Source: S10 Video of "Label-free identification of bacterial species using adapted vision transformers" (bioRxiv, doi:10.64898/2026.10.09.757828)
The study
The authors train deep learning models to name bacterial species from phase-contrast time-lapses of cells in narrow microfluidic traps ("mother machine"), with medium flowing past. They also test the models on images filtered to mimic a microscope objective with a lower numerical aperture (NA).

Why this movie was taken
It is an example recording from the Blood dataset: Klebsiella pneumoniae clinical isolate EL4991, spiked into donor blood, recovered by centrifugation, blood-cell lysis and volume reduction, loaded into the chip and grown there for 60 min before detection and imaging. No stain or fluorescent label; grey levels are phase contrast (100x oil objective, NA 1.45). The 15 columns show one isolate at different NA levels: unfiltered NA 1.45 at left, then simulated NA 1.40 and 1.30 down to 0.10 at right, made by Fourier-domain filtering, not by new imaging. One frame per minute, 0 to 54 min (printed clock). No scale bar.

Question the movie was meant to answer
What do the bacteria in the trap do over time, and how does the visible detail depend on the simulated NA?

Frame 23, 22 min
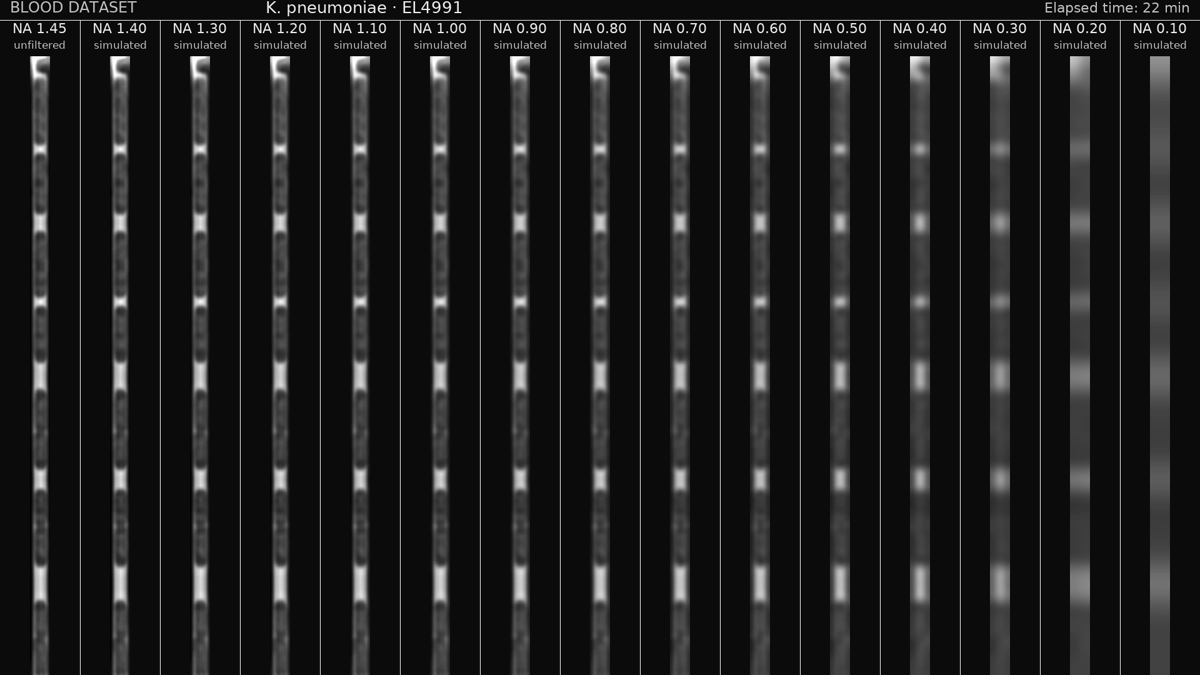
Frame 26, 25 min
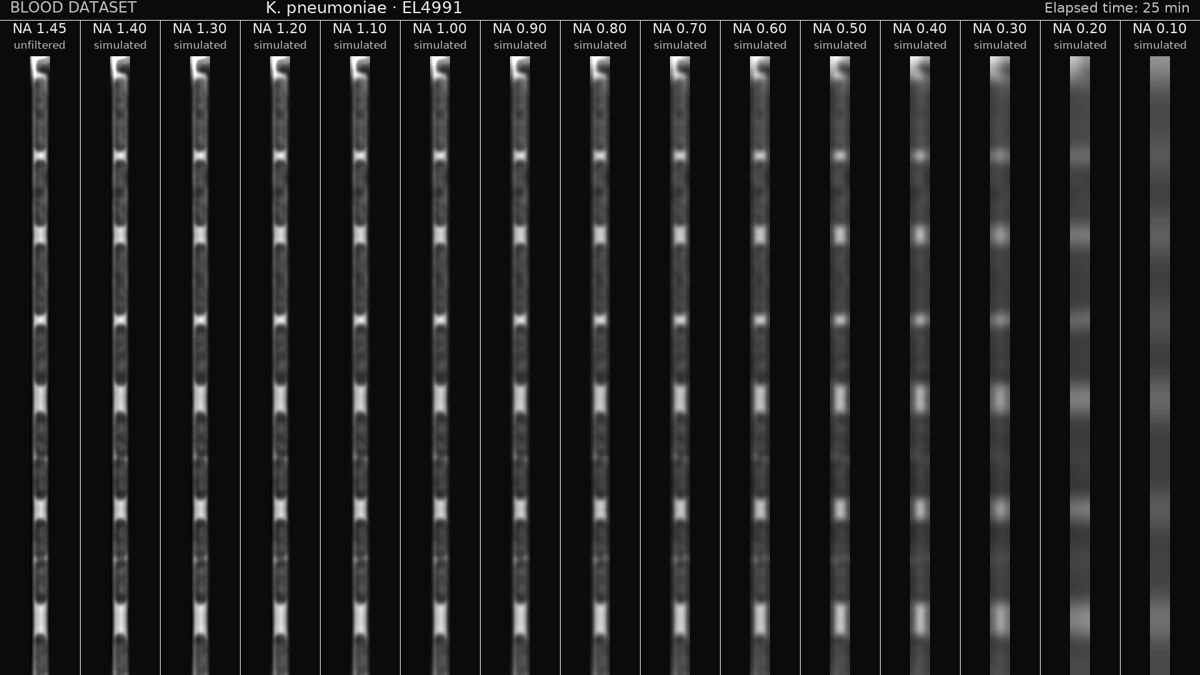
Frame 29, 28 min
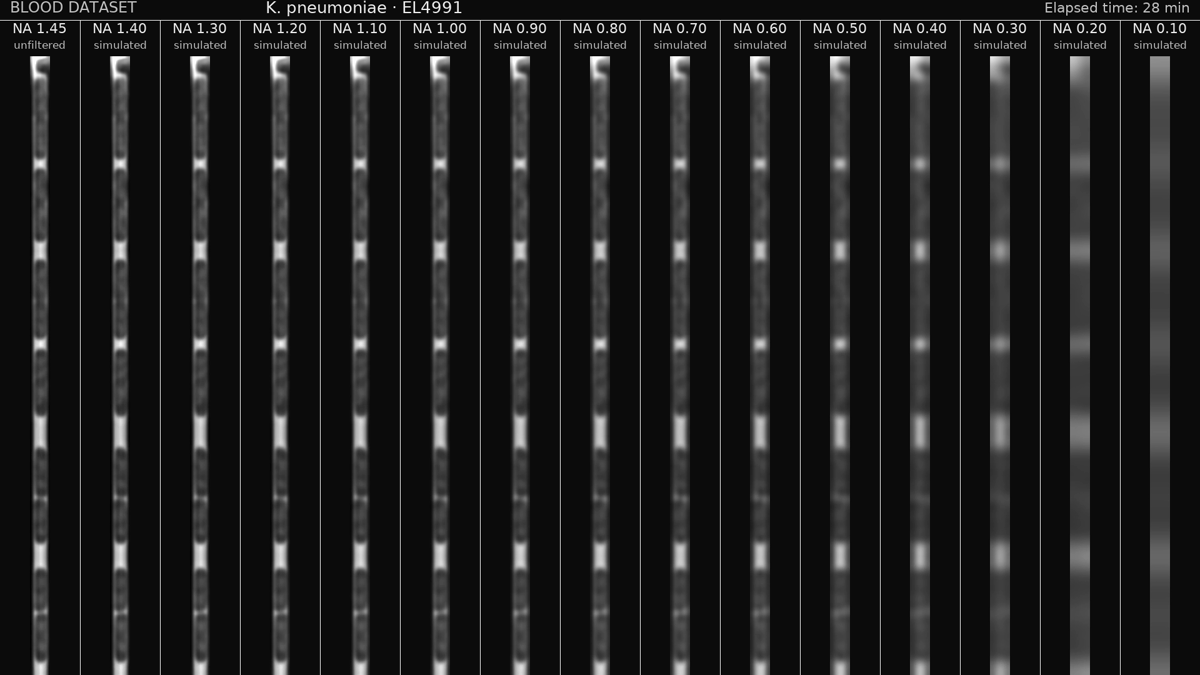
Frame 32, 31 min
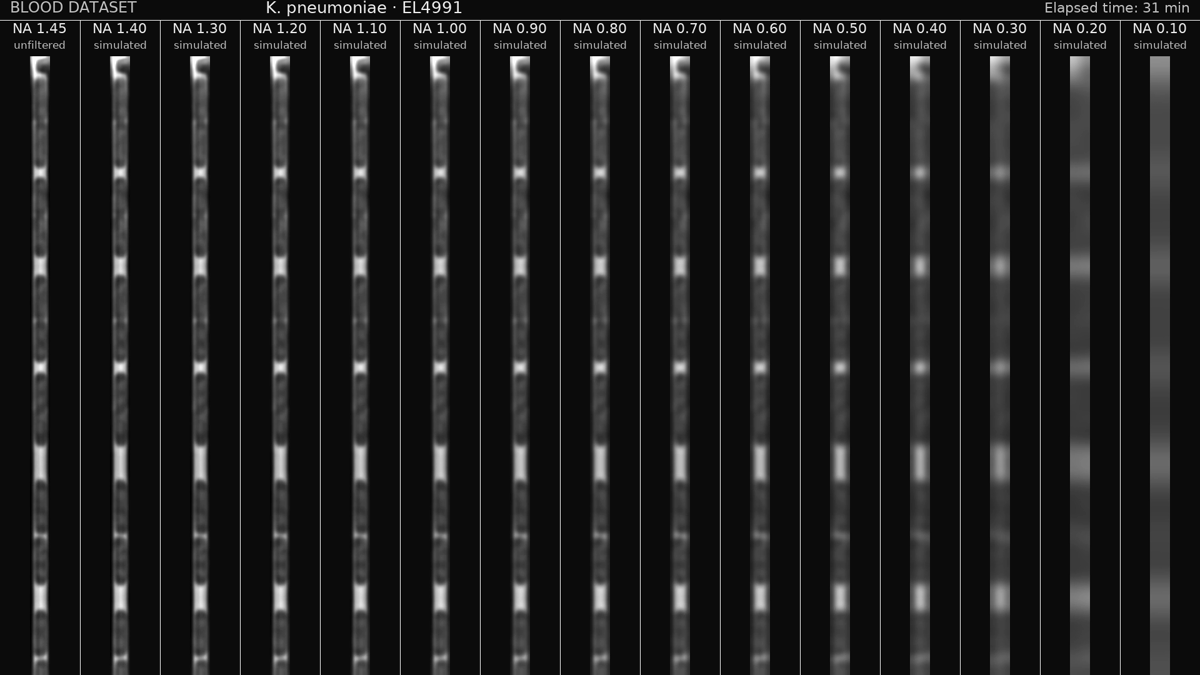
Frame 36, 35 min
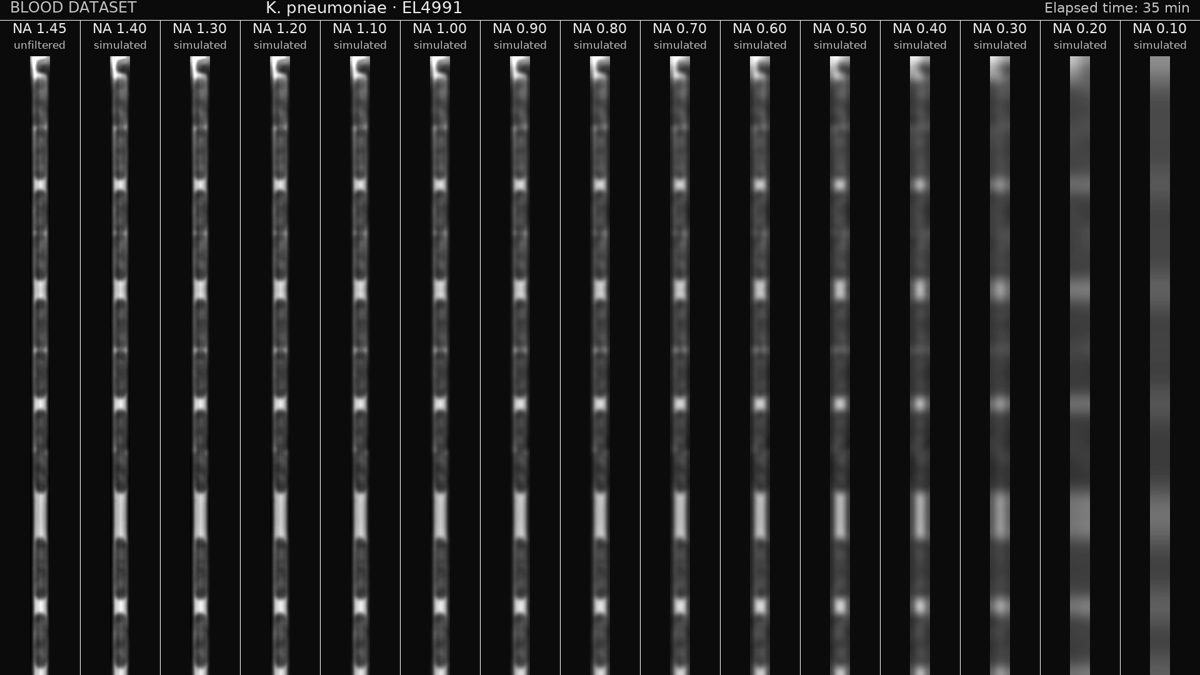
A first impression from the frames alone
Off-centre septa are mirrored between sisters: the half carrying the older pole tends to be longer. Seen: in the third founder's inner daughter the inner half is longer at each frame I could judge (about 10% at 22-25 min), while in its outer sister the outer half is longer. The second founder's inner daughter also has the longer inner half. The first founder's outer daughter splits at 46 min into a clearly longer outer rod (over a tenth longer at 48 min). Followed through the lineage, the longer half has the older pole in each case, and the septum lies nearer the pole made at the previous division. This mirror pattern argues against a simple push, flow or nutrient gradient along the trap, which would shift all septa the same way. Inference: the Min system, nucleoid position or unfinished growth of the young pole may bias the septum. Limits: only four cells show it; the second founder's outer daughter is near equal, and the innermost cell's end is hidden by the trap stop. My lengths are rough readings from contact sheets.

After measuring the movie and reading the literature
Unequal splitting in one trap follows no rule
In this trap five of five second-round cells put the dividing wall at or slightly past the middle so that the older end is longer, but the same measurement in eight other traps of the species finds the older end longer in 17 of 34 divisions, so the pattern looks like ordinary scatter.

Two tests matter for the claim. The one that could be run, the same measurement in other traps, came out against it: the older half is longer in 17 of 34 Klebsiella divisions. The other, labelled FtsZ, Min or DNA, cannot be run here, so any mechanism is untested.

The first reader's observation itself is right. I tracked gaps and septa along the unfiltered column and measured septum position before the daughters separated. The older half takes up 0.528, 0.531, 0.511, 0.502 and 0.522 of cell length in the five cells whose pole age can be followed. Each value is steady to about 0.002 and independent of how the edge is defined. The ten percent length differences are real.

The rule drawn from them does not hold. Four founder divisions in the same movie were not counted. Their pole ages are inferred from gap width, so they are weaker evidence, but in three of four the presumed older half is shorter, and all nine cells average 0.503.

S1 Video shows four other traps of this isolate and four of a second Blood isolate, unfiltered at the same scale; none is the trap of this movie. The mean older-half fraction over 34 divisions is 0.501, 95% interval 0.494-0.508; for this isolate it is 0.504, 9 of 17. Trap averages agree (0.501). A bias as large as in the main trap is excluded in these traps, and the test finds one easily when it is added. Of nine sister pairs, two mirror as claimed, one mirrors the other way and five shift to the same side. Klebsiella in clear medium gives 27 of 54.

Some measurements do not fit a perfectly even split. Random draws of five cells reach the main-trap mean only 2-3% of the time, although this trap was chosen for its pattern. Pooling it with the isolate's other cells gives p = 0.05. The inner half is about 1.5% shorter than the outer in Klebsiella (p about 0.03), and E. coli in Blood leans to the newer half, 45 of 66, opposite to the claim. These are small, uncorrected and mostly in other directions.

What remains is most likely ordinary scatter (inference): 14 of 34 Klebsiella cells have a septum more than 2% off the middle, either way.

The paper shows what appears to be this trap in S7 Fig and the isolate in Fig 1j but measures no septum. The nearest published case is E. coli leaving exponential growth, where old-pole glycogen pushes the septum off-centre; in exponential growth that paper finds symmetric constriction, consistent with the null result. A bias of about 1% in this isolate cannot be excluded.

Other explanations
1. Pole-age bias of the size seen here in K. pneumoniae (Min, nucleoid or unfinished young pole), about 3%. For: 5 of 5 cells here, 3 of 3 in one other trap. Against: 17 of 34 overall; a mean of 0.519 is excluded (p = 5e-6; same isolate p = 0.002).
2. A weaker bias (about 0.51 or less) in isolate EL4991, about 8%. For: CI 0.495-0.513, pooled p = 0.050. Against: 9 of 17 cells; isolate EL4990 gives 8 of 17, mean 0.497.
3. Weak lean along the trap (position, flow or nutrients), about 3% as the cause here. For: the inner half averages 0.493 in Blood K. pneumoniae (p = 0.035) and 0.492 in Clear medium (p = 0.028), both uncorrected. So cells with the old pole outward average 0.507 (12 of 20) and those with it inward 0.492 (5 of 14), each p = 0.12. Against: it would shift all septa one way, and E. coli EL4989 leans the other way (0.509, p = 0.008).
4. Halo or edge artefact at young poles, about 1% for the main movie: two edge definitions agree, and ridge-centre measurement leaves the S1 result at 0.502.

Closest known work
Nearest: PMC12706056 (passages opened). E. coli leaving exponential phase places constriction sites and nucleoids off-centre, with nucleoids nearer the new pole, because glycogen collects at the old pole. Same: asymmetry set by pole age, old-pole space enlarged. Differs: constriction is symmetric in its exponential phase, the likely state of the cells here (inference), which agrees with the null result. Nothing is left as new.
PMC11578582 (passages opened): old and new E. coli daughters differ in elongation rate and ribosomes, not septum position.
Abstracts only: PMC4429545 and PMC4125044 (midcell placement of the Z ring), PMC12802146 and PMC4694651 (polar ageing in E. coli), PMC12416834 (same group's seven-species classifier).

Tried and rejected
- First tracker version linked diffraction texture as ridges in E. coli; replaced by one that keeps only ridges persisting to the movie end or trap exit.
- The later version lost several ridges in the main movie, so main values come from a check, not a check. The S1 Klebsiella tracks were checked by eye on kymographs.
- Is the main trap among the S1 traps? No: the four EL4991 traps differ by a mean of 49-68 grey levels, with profile correlation 0.04-0.27 at the first frame. My first draft said above 53 for all traps, which was wrong.
- Results against a simple "no bias anywhere" reading: E. coli in Blood leans to the newer half (older half longer in 21 of 66, mean 0.491, p = 0.002; EL4876 0.486, p = 0.02). This is opposite to the claim. Cells touch and edges are thin; ridge-centre measurement gives 0.491 too, so I cannot call it an artefact, but E. coli tracks of the final version were not checked by eye.
- Clear-medium E. coli (4 of 9) and E. cloacae (14 of 28) have SD 0.06-0.07 (2-min frames, oblique septa) and are not used as evidence.
- P values are uncorrected and cells within a trap are related.

